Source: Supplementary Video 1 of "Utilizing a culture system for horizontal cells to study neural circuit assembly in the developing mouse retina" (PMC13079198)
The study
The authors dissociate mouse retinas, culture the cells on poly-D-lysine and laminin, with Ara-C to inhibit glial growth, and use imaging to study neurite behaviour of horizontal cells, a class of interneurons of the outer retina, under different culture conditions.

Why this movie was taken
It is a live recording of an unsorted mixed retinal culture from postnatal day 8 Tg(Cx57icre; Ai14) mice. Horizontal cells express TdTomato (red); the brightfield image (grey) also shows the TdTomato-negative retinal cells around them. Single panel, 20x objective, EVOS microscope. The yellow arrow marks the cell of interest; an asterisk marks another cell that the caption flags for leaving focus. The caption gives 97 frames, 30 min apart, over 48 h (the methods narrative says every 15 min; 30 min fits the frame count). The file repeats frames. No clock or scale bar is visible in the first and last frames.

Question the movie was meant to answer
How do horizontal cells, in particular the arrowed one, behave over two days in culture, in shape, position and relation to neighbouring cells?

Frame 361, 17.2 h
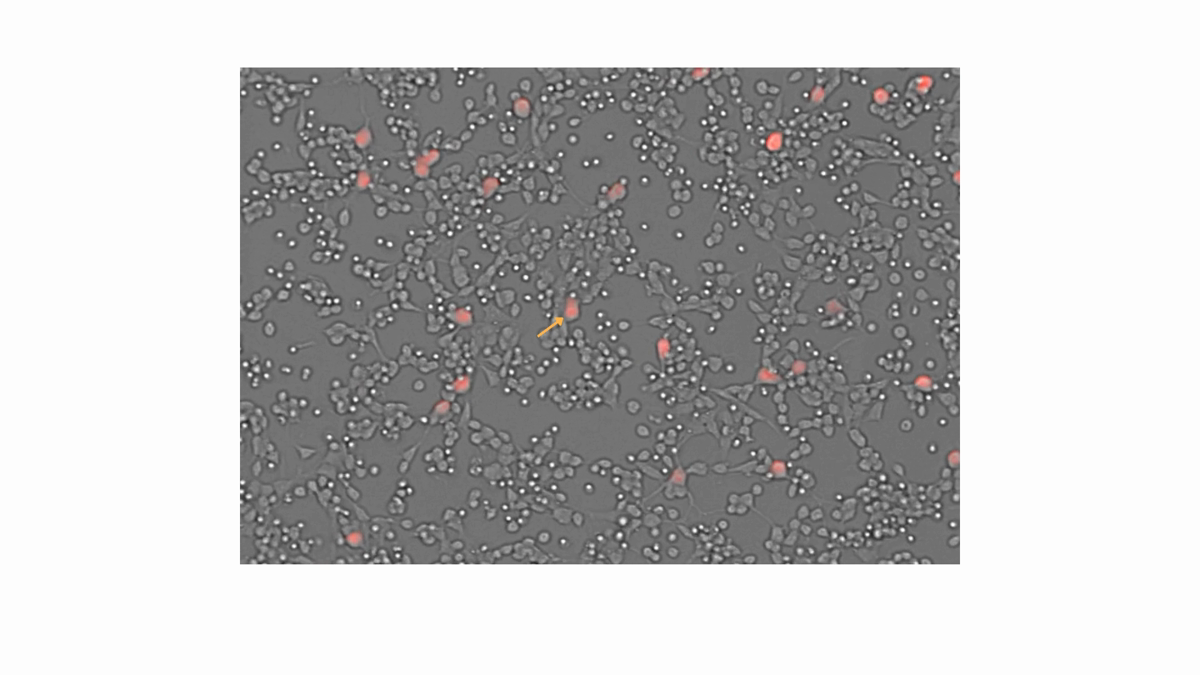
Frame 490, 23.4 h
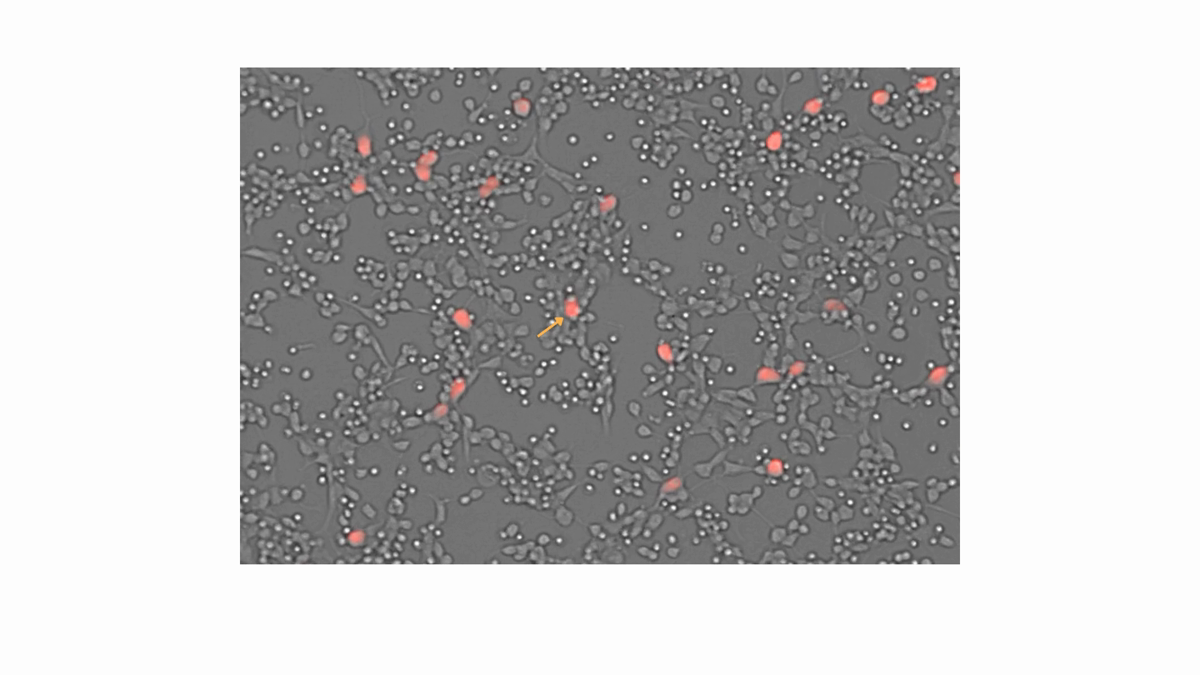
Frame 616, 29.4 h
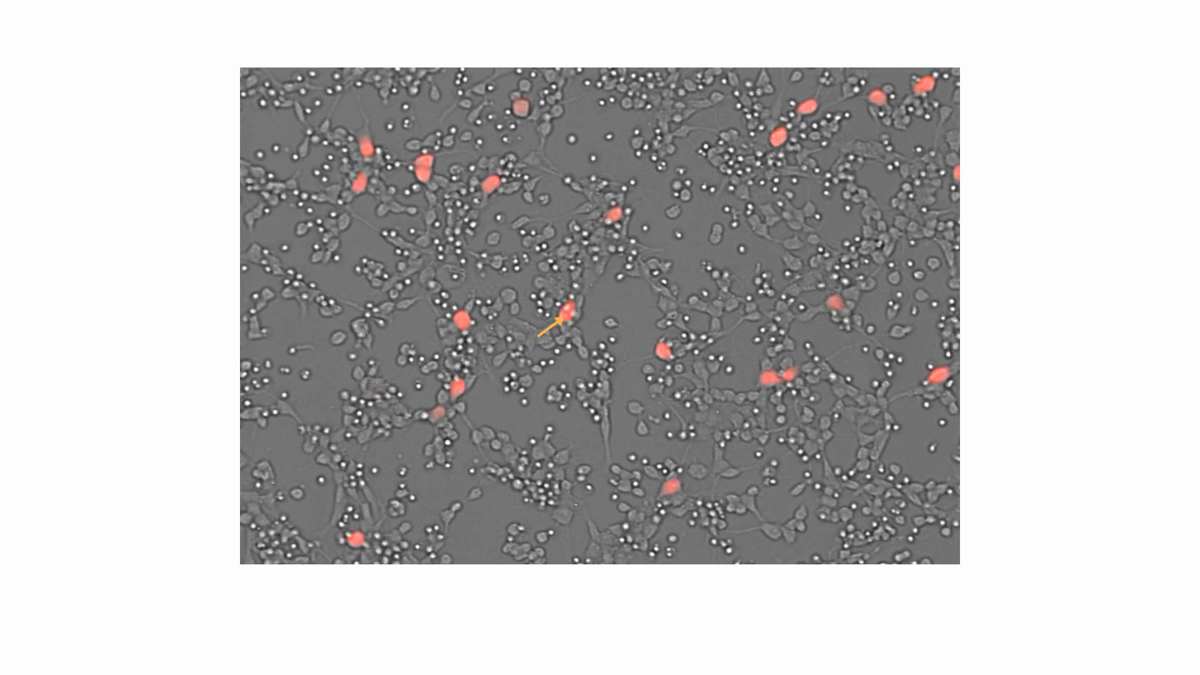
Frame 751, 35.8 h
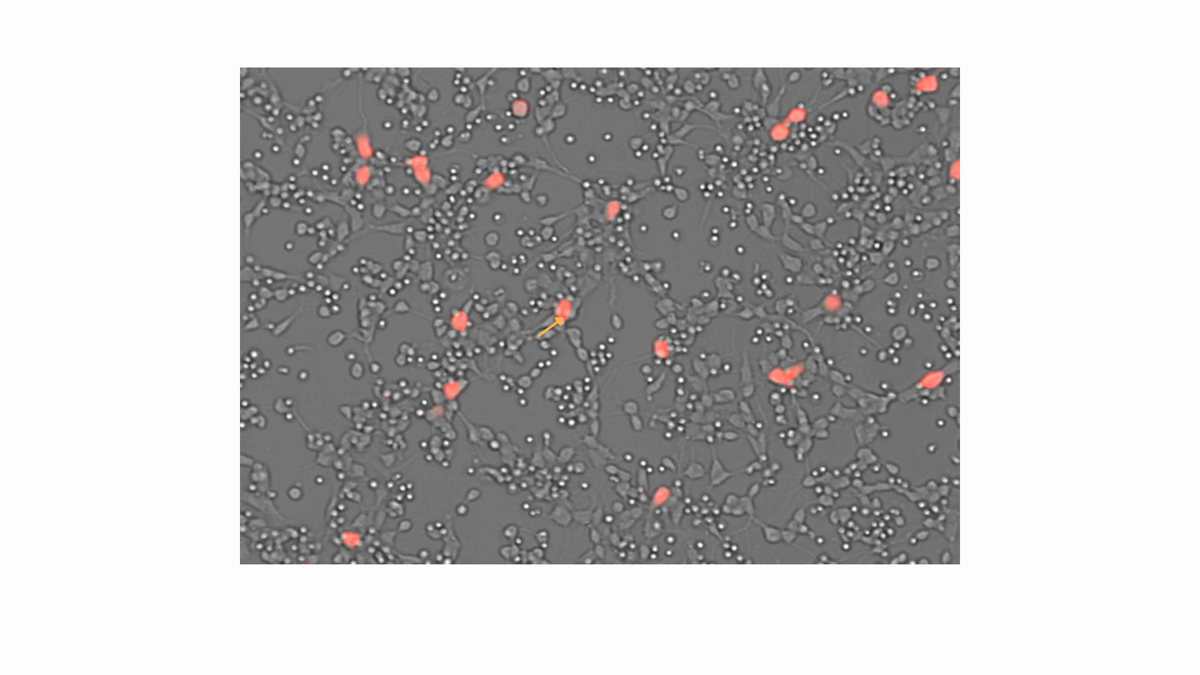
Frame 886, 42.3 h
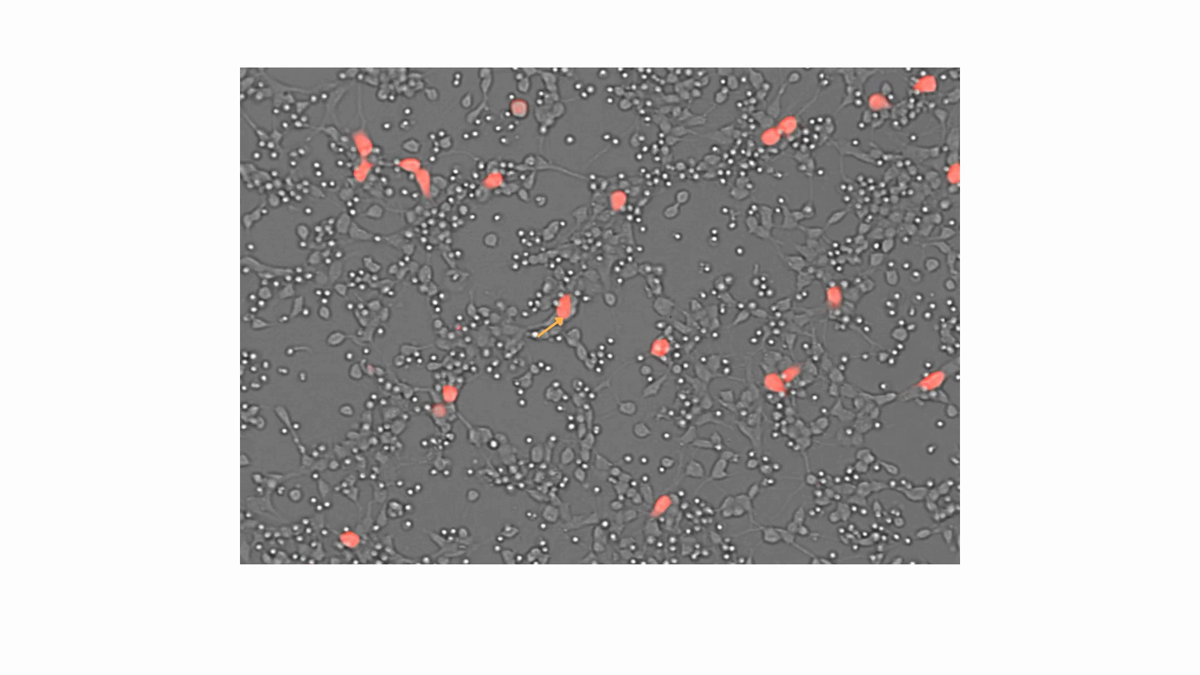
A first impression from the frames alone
The horizontal cell above moves selectively toward the arrowed cell for about half a day, then partly back off. Seen, by rough measurement from the contact sheets: between about 14 and 29 h the gap between this soma and the arrowed soma shrinks by about a fifth, then partly reopens by 41 h. The arrowed cell and the labelled cells to its left and right hardly move meanwhile, so field drift does not explain it. The two cells later carry facing tips with a faint labelled trail between them. Inference: the unlabelled cluster between them may contract as one tissue-like unit, or a process too thin to resolve may already link them. The notes treat the arrowed cell as unpaired and do not report this approach.

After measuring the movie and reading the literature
Labelled retinal neuron drifts towards neighbour, then back
In a dish of mouse retinal cells, one labelled horizontal cell really did shift about one and a half cell widths towards another and then about halfway back, but it looks like ordinary wandering within a clump of cells, and nothing measured shows that it was drawn to that particular neighbour.

The movement is real, in one pair. After removing repeated frames and correcting drift, the upper horizontal cell comes from 133 px to 104 to 107 px of the arrowed cell between 14 and 29 h, and the gap reopens to 118 px at 41 h. Nearly all of it is the upper cell's own displacement, and 16 to 18% of closure remains when measurement starts after the crescent has filled out. Among 17 labelled cells it moved furthest, and 1 of 25 neighbour pairs, this one, closed by more than 15%.

What is doubtful is "selectively". The first reader named the deciding test: do the unlabelled cells converge too? My first flow measurement said yes, but its regions overlapped the moving soma. Repeated with the soma masked out, the answer is mixed. In the first half of the approach, close unlabelled features move 8.5 px while the cell moves 13.7; in the second half they do not follow (-0.7 against 10.4), and wider rings give small values with intervals that mostly include zero. So bulk contraction of the clump is not upheld. The cell outruns its surroundings, with partial local co-movement early on.

That leaves individual motility or a direct pull. A pull by the arrowed cell is not excluded: the early heading is within 3 degrees of it, the return within 4 degrees of straight away, and a faint labelled trail spans the gap at 44 to 48 h. But the clump centroid lies on the same line, the heading later swings 47 degrees off, and the gap to another horizontal cell shrinks as well. The trail appears only after the display gain changes, so it cannot be timed. Figure 2 shows neurites that the movie hides; unscaled fluorescence, or cutting the link, would be the test, and neither is available.

In Video 2, over the same hours, 3 of 18 cells move as far in soma widths, two of them with doubtful links; 8 of 36 pairs close by more than 15%, and only one then reopens, weakly. Approach is therefore common in these cultures; a reversal of this size was not seen again.

The passages read in the paper describe neurites and contacts, not soma movement, and Figure 2A does not show this pair. Soma migration and clustering are established for cultured neurons (PMC3222678). I call this a real but modest event: one cell wandering within a clump and partly returning. Cause and mechanism are untested.

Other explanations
1. Local compaction and re-stretching of the clump, cell carried passively: about 25%. For: touching features move about 60% as far in the first half; flow graded to about zero at the arrowed cell. Against: little or no following in the second half, no steady change in clump area or centroid.
2. Selective attraction to, or neurite pull by, the arrowed cell: about 15%. For: heading 2.5 degrees off the arrowed cell at 14 to 22 h, return 3.6 degrees off straight away from it; the cell outruns its neighbours, which the first reader said would favour migration or a direct link; late trail. Against: the clump centroid lies within 1.9 degrees of the same heading; heading 47 degrees off at 22 to 29.5 h; the gap to a second horizontal cell also falls 13%. Needed test, not possible here: unscaled fluorescence or perturbation (cutting the link) to time it.
3. Drift, crescent filling or refocusing as the whole effect: about 5%. Against: checks.
4. Homotypic repulsion causing the return: untested, since contact time is unknown.

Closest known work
Nearest: PMC3222678 (opened, passages): somata of dissociated neurons migrate and cluster over hours, with a working model of neurites under tension dragging neighbours together. Same kind of event; differs in cell type and patterned substrate. What is left as new is one horizontal cell's back-and-forth excursion, with no mechanism shown.
PMC6783273 (opened, passages): migration, clustering and neurite outgrowth in cortical cultures over weeks; its model has erratic movement before contact and migration towards partners after.
PMC11440617 (opened, passages): starburst cells exclude homotypic somata; cites transient horizontal cell tiling (Huckfeldt 2009, PMC2743396, not available). In vivo, and no approach.
PMC5358108 (abstract only): dissociated zebrafish retinal progenitors re-aggregate within hours in 3D wells.
PMC13079198 and PMC10441513 (opened): same cultures, no soma movement reported in what I read.

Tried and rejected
Full explanation by drift, crescent filling or tracking jitter. Uniform clump contraction. My own first account, a passive ride on a contracting rim: its support (annulus flow, per-step r = 0.73; features 9 to 25 px away, 2 to 5 per window; a rim kymograph whose columns include the cell itself) overlapped the moving soma, and soma-free tests did not uphold it. Flow at the soma itself agrees with the red centroid (r = 0.88, 18.5 against 16.5 px). An unlabelled elongated cell reaching the rim at 23 to 28 h was considered as a cause of the return; untested. Larger Video 2 gap changes (about -41 to -44% by 41 h, partly reopening by 45 h) come from 2 pairs that share one cell, and fall after the display change, so I do not lean on them. Matching Figure 2A to the movie failed.

